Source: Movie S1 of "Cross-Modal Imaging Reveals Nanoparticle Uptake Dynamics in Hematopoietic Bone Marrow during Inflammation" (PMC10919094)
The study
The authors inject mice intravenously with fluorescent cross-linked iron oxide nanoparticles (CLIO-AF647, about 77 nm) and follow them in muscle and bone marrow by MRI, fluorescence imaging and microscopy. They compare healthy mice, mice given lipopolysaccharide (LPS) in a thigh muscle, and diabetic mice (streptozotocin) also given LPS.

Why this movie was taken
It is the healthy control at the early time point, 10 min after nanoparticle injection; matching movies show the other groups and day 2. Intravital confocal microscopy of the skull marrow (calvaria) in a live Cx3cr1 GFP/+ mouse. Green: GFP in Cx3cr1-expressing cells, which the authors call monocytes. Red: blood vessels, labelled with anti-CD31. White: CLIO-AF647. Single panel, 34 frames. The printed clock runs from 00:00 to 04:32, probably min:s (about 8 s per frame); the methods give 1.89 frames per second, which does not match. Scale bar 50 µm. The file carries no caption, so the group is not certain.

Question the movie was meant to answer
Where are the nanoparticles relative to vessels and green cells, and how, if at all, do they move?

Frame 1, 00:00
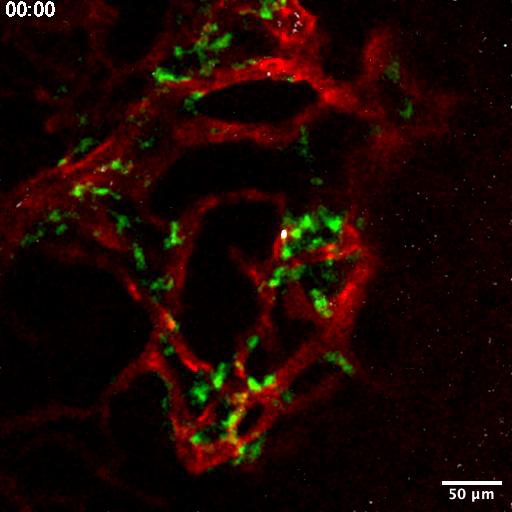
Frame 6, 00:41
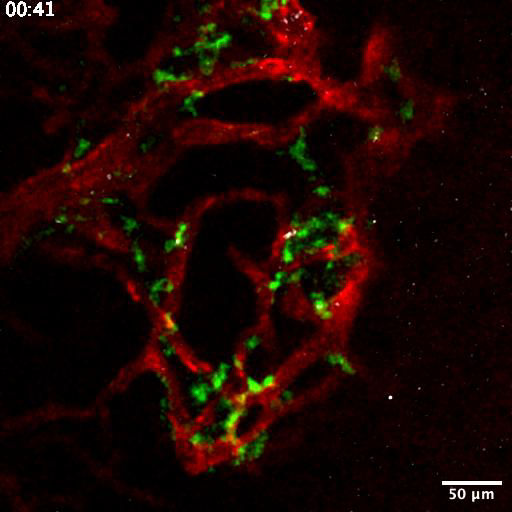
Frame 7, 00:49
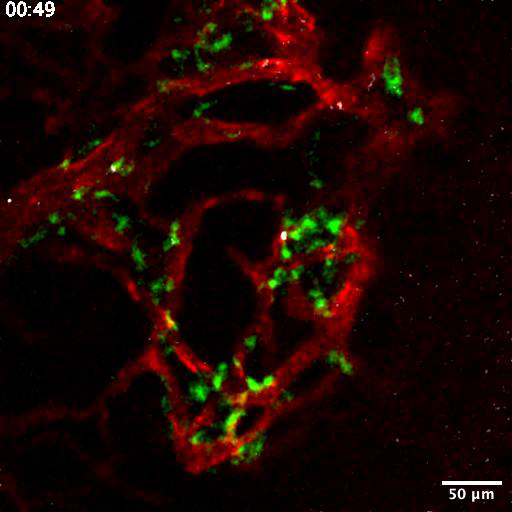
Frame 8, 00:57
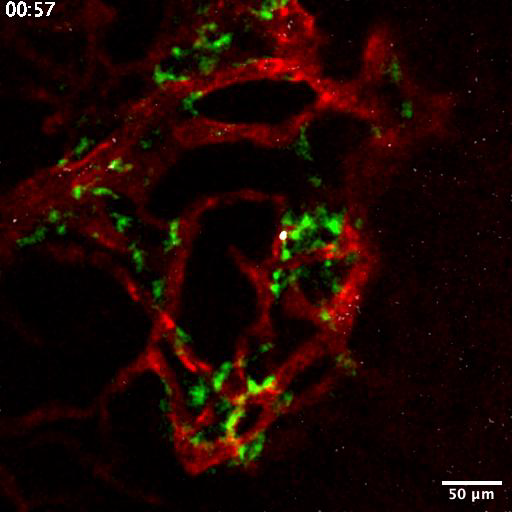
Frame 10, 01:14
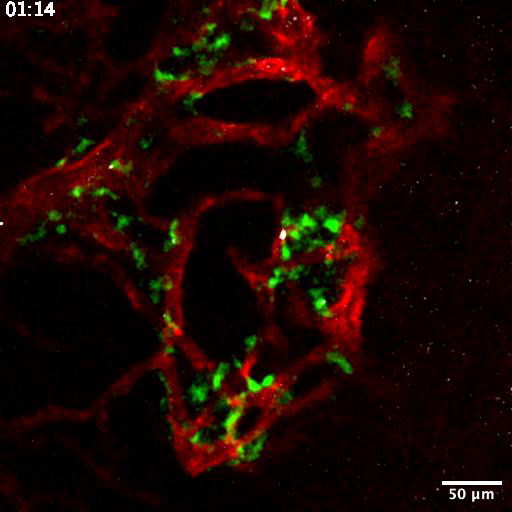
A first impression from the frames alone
The largest CLIO store has little GFP and does not grow. Frames: the brightest deposit, several micrometres across, is present in all 34 frames next to GFP cells but overlaps little GFP, and shows no convincing growth while CLIO passes elsewhere. Established knowledge: sinusoidal endothelium and marrow macrophages clear particles. Inference: the main early sink may be a GFP-negative cell, endothelium or a lodged aggregate, so scoring only GFP cells could miss it. Lack of growth suggests it was loaded in the first 10 min and then saturated, or that little free CLIO reaches it.

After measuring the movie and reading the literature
Biggest early nanoparticle spot sits on vessel wall
About ten minutes after injection, one bright nanoparticle spot in this skull-marrow field stays fixed at a vessel edge for four and a half minutes without detectable growth, but its image is too close to saturation, and too near green cells on one side, to say which cell, if any, holds it.

The tests that would decide this cannot be run here: there is no cell-type marker, no z-stack data, no pre-injection frame and no unclipped intensity. Two checks that could be run went against the first reader's interpretation.

About ten minutes after intravenous CLIO, this control skull-marrow field holds one outstanding deposit on a CD31-positive vessel edge beside a dense group of Cx3cr1-GFP cells. It is present in 34 of 34 frames and moves only with the tissue. Its displayed width, about 6 µm, is inflated by clipping; fitted flanks suggest 3 x 4 µm.

Its signal does not rise: -4 +/-12%. The core is close to the display ceiling, however. Artificial growth of 30% was detected, 20% was borderline and 10% was missed. The same measurement registered a rise of 60-76% in a nearby GFP cell, though that cell was chosen by eye.

'Little GFP' is only half right. White fills all three channels, so GFP in the core cannot be read. The vessel side is nearly free of GFP, but the lower edge continues into a green stalk leading to a bright GFP cell about 16 µm away. Neither of the two static sites in this movie is GFP-low, although 84% of vessel pixels are.

In the two inflamed day-0 movies, 43 of 50 static deposits are GFP-low and one of 50 rises. About nine in ten vessel pixels there are GFP-low anyway, so CLIO is simply not enriched on GFP cells yet; a dedicated GFP-negative sink is not shown. In the inflamed day-2 movies only 10 of 65 and 13 of 117 sites are GFP-low, below chance. There is one movie per group.

Why it does not grow is untested. Traffic near it is below the field average (6 events against 21.5 expected), but a quarter of random vessel sites are as quiet. I favour early capture or lodging at the vessel wall (45%), over a GFP-positive process (30%), a free aggregate (15%) and debris (10%).

The source paper already holds the main point. It says day-0 particles lie in vessels and had not yet colocalized with GFP monocytes, and Figure 8B shows this field with this very deposit circled; Figure S4A shows the same pattern, and Figures 5 and 6 are ex vivo or MRI and do not bear on it. Uptake by scavenger endothelium is known in zebrafish. What remains is a growth null at one near-saturated spot. The finding is ordinary and of low interest.

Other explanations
1. Tip or process of a GFP-positive phagocyte, about 30%. For: GFP rises to 66-90 at the bottom edge and runs into a stalk joined to a GFP cell; 0 of 2 static sites here are GFP-low against 84% of vessel pixels (only two sites). Against: almost no GFP on the vessel-side edge; core unreadable; edge GFP may be blur from neighbours.

2. Intravascular or adherent CLIO aggregate without cell uptake, about 15%. For: compact, very bright, two-lobed in frame 6. Against: nothing direct; no z-stack data or electron microscopy.

3. Autofluorescent debris or pigment, about 10%. For: no pre-injection frame. Against: the white overlay alone makes all channels bright, and the authors circle it as CLIO.

Separate from what it is, no growth could mean a full cell, low supply, or slow growth hidden by clipping (below about 20-30%). The data do not choose between these.

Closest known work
Nearest opened: PMC10919094 (source): the same vessel-associated, non-colocalised day-0 CLIO, with this deposit circled. Left as new: only a growth null for one near-saturated spot.

PMC9665412 (opened in passages): in zebrafish, nanoparticles avoid GFP macrophages and are taken up by scavenger endothelium through Stabilin-2; it cites sequestration well under 1 h. Same idea of an early non-macrophage sink; different species, vessel bed and particle.

PMC8542980 (not opened, abstract): liver sinusoidal endothelium removes nanoparticles from blood. Different organ.

PMC6361944 (not opened, abstract): liver sinusoidal endothelium fluoresces within 20 s of nanoparticle injection. Different organ and particle.

PMC4961461 (not opened, abstract): perivascular skin macrophages reach through endothelium to capture blood-borne molecules; relevant to rival 1.

PMC5611421 (opened): no match for CX3CR1, so it does not settle whether marrow macrophages would be GFP-negative.

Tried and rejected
Independent movement: rejected, its drift equals tissue drift. Reading GFP from the white core: rejected, no headroom. Unmixing odd frames 6, 16, 24 and 27: flank green excess (37-44) is like ordinary frames (26-44). No growth as proof of saturation: rejected, sensitivity too low. Low local supply as the explanation: my first reading from a check, weakened because the site ranks only at the 20th-31st percentile of random vessel discs. GFP-low day-0 sites as evidence of a GFP-negative sink: weakened, 85-93% of sites against 90-91% by chance. GFP cells that seem to gain CLIO: a lead only; of three tested, one rises with flat GFP, one rises (p=0.02) as its GFP falls 12%, one has p=0.15 as its GFP falls 32%, suggesting focus change. Tests that cannot be run: z-position, cell markers, pre-injection frames, raw unclipped intensity.

